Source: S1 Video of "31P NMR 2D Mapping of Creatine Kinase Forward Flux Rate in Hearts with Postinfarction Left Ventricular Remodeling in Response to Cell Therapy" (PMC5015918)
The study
The authors make cardiomyocytes, endothelial cells and smooth muscle cells from human induced pluripotent stem cells (hiPSCs), inject them through a fibrin patch into infarcted pig hearts, and use phosphorus magnetic resonance to map energy metabolism in regions of the heart.

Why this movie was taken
It is part of the basic description of the cardiomyocytes before any use in animals. It shows a cultured sheet of hiPSC-derived cardiomyocytes, made from reprogrammed male neonatal dermal fibroblasts by modulating Wnt signalling (CHIR99021, then IWP-2), probably about 13 days into differentiation (inferred). Whether lactate purification had started is not stated. The line constitutively expresses GFP, but the single-panel view looks like transmitted light with no fluorescent marker; the microscopy method is not given. The paper does not say what the darker areas or orange-brown spots are. No clock or scale bar is visible in the frames supplied; frame interval and scale are not stated.

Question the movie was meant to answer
Does the cell sheet show any movement, and if so, where in the field and with what timing?

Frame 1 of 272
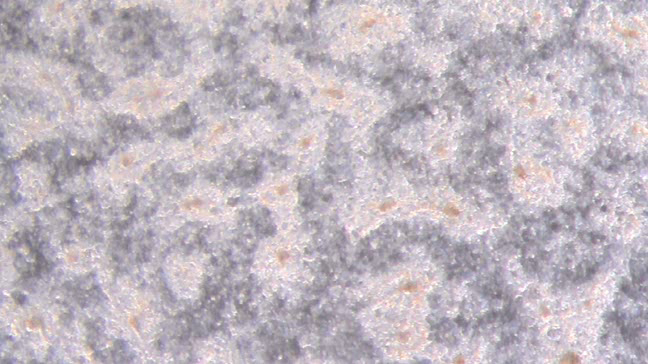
The system is a dense sheet of cardiomyocytes made from human iPSCs by switching Wnt signalling on with CHIR99021 to induce mesoderm, then off with IWP-2 to push that mesoderm toward heart muscle. In such cultures generally, immature cardiomyocytes fire spontaneously: membrane pacemaker currents and calcium cycling from the sarcoplasmic reticulum bring the cell to threshold, calcium entry triggers further release, and calcium binding to troponin lets myosin pull on actin. Gap junctions pass the depolarisation on, so coupled cells shorten nearly together, and non-muscle cells are tugged passively. The movie tests whether this sheet moves, and whether its regions share one rhythm.

Here the cells form a crowded, continuous layer without clear individual outlines. Thicker-looking, optically dense patches interweave with paler tracts, one of which forms a smooth arched band between two compact dense spots, as if the tissue there were under tension. The patches are probably multilayered cell mounds, and the spots could be clumped cells or debris; contrast from thickness and refraction cannot identify cardiomyocytes. A single frame also cannot separate contracted from relaxed tissue, so beating remains untested; the spots and the band's edge give natural landmarks for detecting it.

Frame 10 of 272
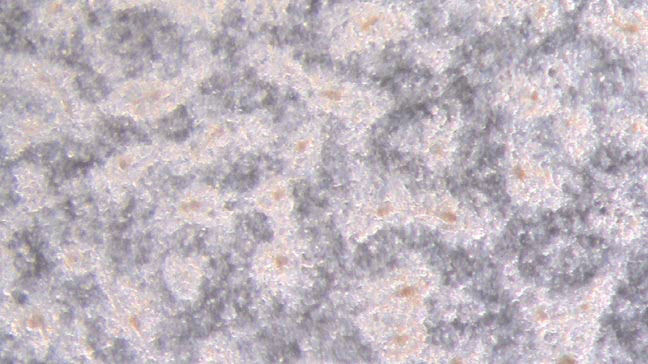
The cell sheet is deforming under mechanical force, the first sign that it is active. Tissue in the centre and lower centre, including the arched band and its two spots, shifts down and slightly left, while spots toward the upper right move about as far up and slightly right. Spots toward the lower left stay almost still, so stage drift cannot explain this. The movement begins at once; by the end the upper-right rise is levelling off and the band, though still sinking, has stopped moving left.

The band travels almost as a unit, its two spots keeping their spacing, so it is probably being towed rather than shortening itself. The tissue between the band and the upper-right spots gains roughly 5-8% in area, while tissue below the band loses a few per cent. Either cardiomyocytes below and around the stretched zone are contracting and pulling it open, or its own cells are relaxing after an earlier contraction. Myosin-driven shortening passed through cell junctions and matrix would explain the regional pull, but without recoil or repetition this is not yet a demonstrated beat.

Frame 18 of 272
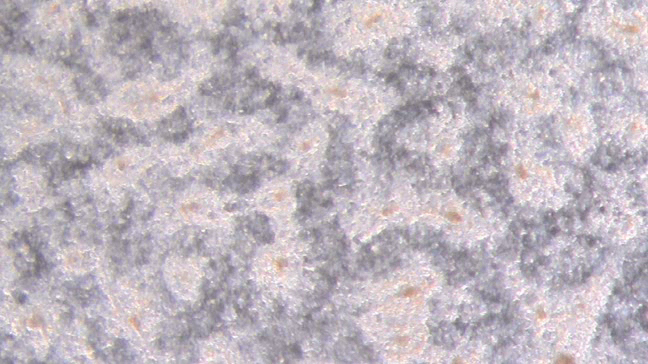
The stretched zone of the sheet is moving across it. It lay between the centre and the upper right; now the tissue there is shortening again, and the stretch has passed leftward into the centre and the upper left of centre. As it passes, the central tissue, including the arched band and the spots above it, swings right, and the topmost spots also rise. The upper-right edge has crested and begins to sink. The lower-left spots stay fixed and those on the left edge barely move, so this is again local deformation. The central swing starts slowly, then builds, and has not clearly peaked.

The band keeps its two-spot spacing, which supports towing. The simplest reading is that cells right of centre are shortening, actively or elastically, and drawing the centre toward them. But the band regains its leftward displacement and scarcely rises, and the stretch has changed place rather than simply fading, so recoil alone does not explain it; regions contracting one after another probably contribute. The changed texture of the dense patches could reflect cells bunching or a focus shift. One reversal of direction suggests beating, but a repeated cycle is still needed.

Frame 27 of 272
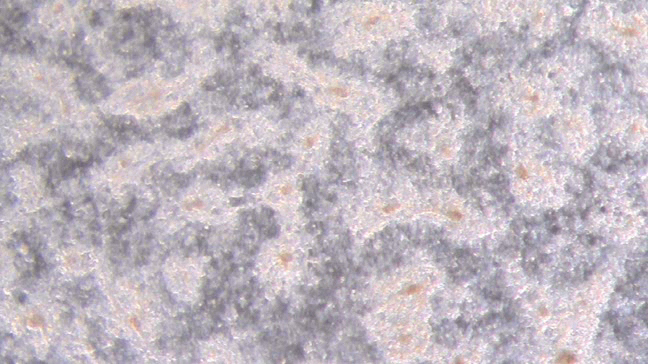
The zone of stretch has now reached tissue left of centre, continuing in the same direction from the upper right. Spots there travel up and right, farther than the band or anything on the right, and the upward part comes mostly later. The tissue they leave behind, between them and the still lower-left spots, lengthens by roughly 6-9% in area, while the upper centre and right shorten and the topmost right-hand spots sink, reversing their rise.

Cardiomyocytes could be contracting one region after another, each pulling on neighbours that have not yet shortened, or relaxing one after another; these frames cannot tell a contracting front from a relaxing one. A spreading excitation passed cell to cell through gap junctions would give such an order, although viscous lag in a passive sheet could also delay the far side. The band's left end lifts more than its right, so it tilts and no longer moves as a unit. Dense patches left of centre look broader, perhaps from bunching or focus change. The ordered shift fits a beat spreading through the sheet, but a repeated beat is not yet shown.

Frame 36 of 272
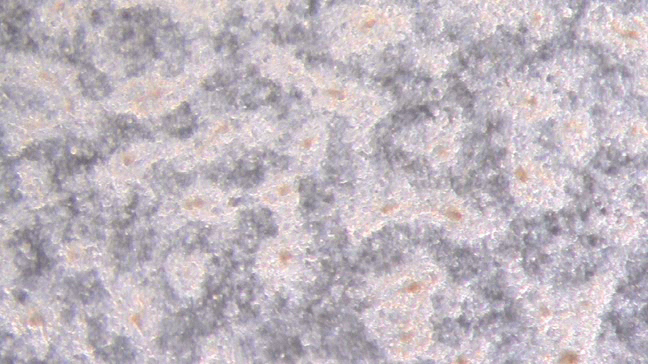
The deformation is now leaving the sheet at its lower-left side. The biggest movement is at the left edge, where the tissue and the lower-left spot nearer the centre are drawn up and right, while only the outermost lower-left spot stays nearly still. I called the lower-left spots fixed; the firm anchorage is narrower than that. The region just left of centre and the lower centre, stretched a moment ago, shorten again by roughly 5-9% in area, and the spots that led the last movement have crested and are turning back left. The band has settled slightly left.

Tissue along the top sinks and drifts left, largely reversing its early rise, and the upper-right edge is just starting to stretch again. The sheet changes gradually, without a single abrupt twitch. Elastic return as cardiomyocytes relax could lower the top, but the left edge moving last and away from its resting place is better explained by a pull that has spread across the sheet from the upper right. This could be one complete out-and-back cycle, but a repeat is still needed to show rhythm.

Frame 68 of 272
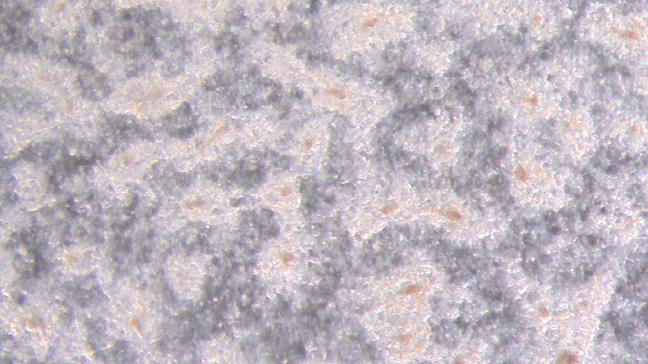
The sheet repeats its motion, which makes spontaneous beating by cardiomyocytes the best explanation. The upper right stretches first again, about 35 frames after it first did; the stretch passes through the centre and reaches the left about 25 frames later. Spots follow the same order: those at the upper right crest first, then the top, then the tissue left of centre. There the tissue is pulled left, then down, swings back right and finally rises almost to its starting place.

The outward and return paths differ, and the crest shifts steadily across the sheet. A single contracting patch with passive elastic recoil should do neither, so neighbouring regions probably contract in sequence as excitation spreads, though viscous lag may widen the loops. At the lower centre the last stretch does not simply die: a patch there spreads right along the lower edge, against the main direction, while the next wave starts above. It could be the wave turning back around slowly conducting tissue, or a separate focus.

The outermost lower-left spot still moves little. The dense patches, pale tracts and band persist without visible tearing or detachment.

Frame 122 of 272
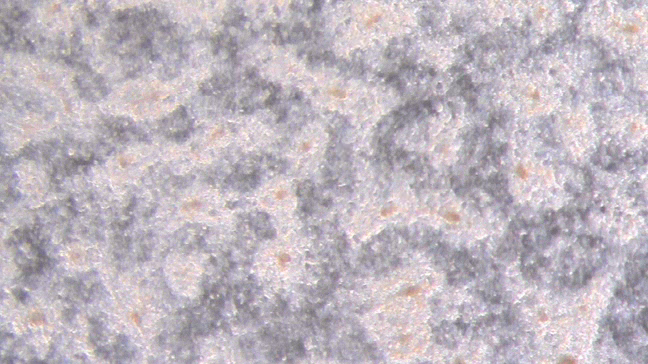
The cardiomyocytes are sustaining the beat: two more waves of stretch enter at the upper right, 36 frames apart. The first has crossed to the left side; the second has reached the centre. The arched band follows, swinging left and right twice, sinking, rising, then drifting down and slightly left before starting up again. At its low point the upper-right tissue is at its highest, as in the first excursion. The band rises faster than it sinks, but without a force or calcium signal neither phase can be named contraction. The spot at the top turns slightly before the band, in line with a wave arriving from the upper right.

The lower part keeps its own time. Lower-left spots reach their high points about 42 frames apart, not 36, and now stay raised; along the lower edge a stretch again spreads from the centre toward the right, against the main wave. Weak electrical coupling, partial conduction block or a second pacemaking focus could each do this, and towing by neighbours may add to it. Patches and band keep their arrangement, without tearing, so cell contacts and adhesion are probably withstanding the strain.

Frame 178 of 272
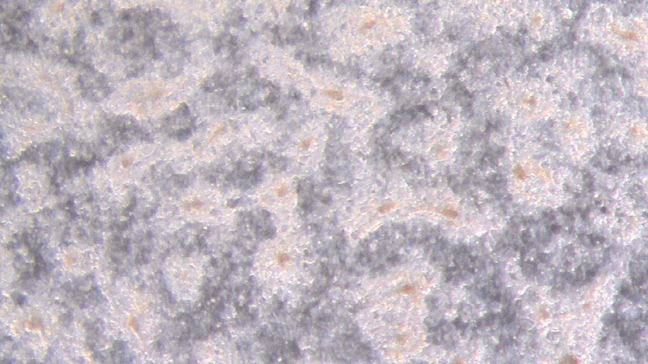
The cardiomyocytes in the upper part hold a steady rhythm, but the left side is disturbed for one beat. The upper right keeps its 35-36 frame spacing, and the band drifts down and left, swings right and up, then turns left again, nearly closing a loop in that time.

Early in the interval, tissue at the left edge stretches before the main wave has arrived, and the order there runs upward from the lower left rather than down toward it. The lower-left spots, raised until now, drop and swing left within about eight frames. As the two disturbances meet, tissue left of centre makes little more than half its usual excursion, and the lower-left corner shows no separate stretch until the following wave. The next wave brings the left side back up, though not yet with full movement. An early excitation at the left edge colliding with the main wave, or a partial block of it, would fit; only voltage or calcium could show which.

Compared with the last view the band is higher and the upper-right tissue lower, so the tissue between them is shorter. Patches and band persist without tearing, so the missed excursion is a fault of rhythm, not of the tissue's integrity.

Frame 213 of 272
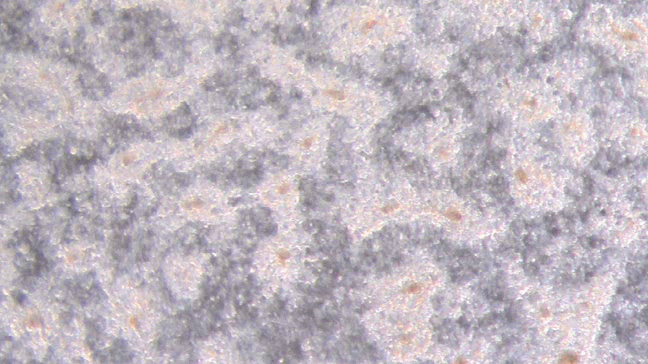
The cardiomyocytes complete another full crossing. Stretch enters at the upper right, passes through the centre about 12 frames later and reaches the left after about 20-25, so the usual order is back and the tissue left of centre regains its full excursion. The earlier weak beat there was therefore temporary.

The spots follow this order. The band sinks, swings right and starts to rise, while the tissue left of it is still low and turns right only later. At the end of the interval the left side sits higher and the band's right end lower than before, so the sheet shears rather than sliding as one. Excitation spreading slowly through gap junctions would produce the delay, and uneven contraction or viscous drag could add to it. The lower-left spots move only a little in this cycle, so this region still does not follow the main wave beat for beat.

As the wave dies out at the left, a stretched patch remains at the lower centre and starts moving right, as it did after an earlier beat. Dense patches, pale tracts and the band keep their arrangement with no tear or detachment, so junctions and matrix carry the repeated strain.

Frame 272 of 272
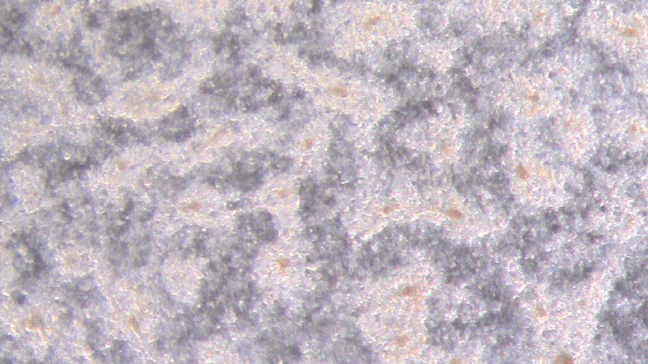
The cardiomyocytes are still driving a repeating beat as the movie ends. Two more waves of stretch start at the upper right 36 frames apart; the first crosses to the left and the second is reaching the left of centre at the last frame. The spot below and left of the band sinks, rises within about nine frames, drifts left at nearly constant height, then drops sharply and swings right, closing a loop in about 36 frames with no extra stroke.

During the leftward drift the band sinks and the upper-right tissue rises; then, as the spot drops, the band rises while the upper right is cresting. Just before the drop, tissue below the spot stretches; during the drop it shortens while tissue above stretches. That pattern fits contraction of the tissue below, although relaxation above could contribute. Twice the lower-centre stretch spreads right along the lower edge, against the main wave, and its two passages are farther apart than those above, so the lower region still runs out of step.

Patches and band stay intact, so the spot's final position reflects beat phase rather than damage. The sheet moves rhythmically and in a set order above, less regularly below; which cells generate the force remains unknown.

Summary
The sheet behaves as a mechanically linked layer of hiPSC-derived cardiomyocytes that beats spontaneously. In such cells generally, pacemaker currents and calcium cycling trigger myosin-driven shortening, gap junctions spread the signal, and junctions and matrix pass on the pull. Only the resulting movement is visible here.

Each beat crosses the sheet as a wave. A zone of tissue stretched by several per cent in area enters at the upper right, passes the centre about 12-15 frames later and reaches the left after about 25. In the upper right the motion repeats to the end: low points fall near frames 39, 75, 110, 145, 180, 216 and 252, every 35-36 frames. Frames 176-178, about five cycles after frame 1, nearly restore the starting arrangement. The lower part is less regular. Stretch spreads right along the lower edge, against the main wave, about every 40-50 frames, and near frames 125-135 the left edge stretches early and tissue left of centre loses about half its excursion for one beat. Dense patches and pale tracts persist without tearing.

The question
The sheet moves, and the movie answers this clearly. It moves almost everywhere, most in the centre and upper right and least toward the lower-left corner. The timing is ordered: the upper right leads and the left follows by about 70% of a cycle. The lower edge and lower left do not keep the same rhythm. The visible motion does not identify which cells generate force, because neighbours are also towed, and it cannot tell a contracting front from a relaxing one.

The upper rhythm is clear in frames, about 36 per cycle. The rate in beats per minute and the conduction speed remain unknown without a frame interval and scale. About one frame in five repeats the one before, so the file was probably converted from another frame rate.

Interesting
1. The wave needs most of a cycle to cross the field. A single pull on a passive sheet should not advance so evenly, so spreading excitation is likely, but its link to the motion is indirect. In another hiPSC-cardiomyocyte sheet excitation spread one way while contraction began at several sites (PMC7511828). Voltage mapping with motion tracking at a known frame rate, with and without gap-junction blockade, would test it.

2. The lower edge runs backwards and out of step. After some beats the stretch seems to turn around the lower centre; after others a patch appears there anew. The wave may re-enter around poorly coupled tissue, as reported in rat cardiomyocyte layers on glass (PMC4452796), or a second focus may fire there. The motion is clear, the cause a guess. Calcium imaging over a wider field, and a laser cut across the lower centre, would separate them.

3. Most compact spots lie within pale tracts, not dense patches. They might be cell clumps gathering surrounding tissue, or trapped dead cells. The placement is fairly clear; a contractile role is a guess. Focus stacks, viability dyes and troponin staining, then laser cuts beside spots, would test it.

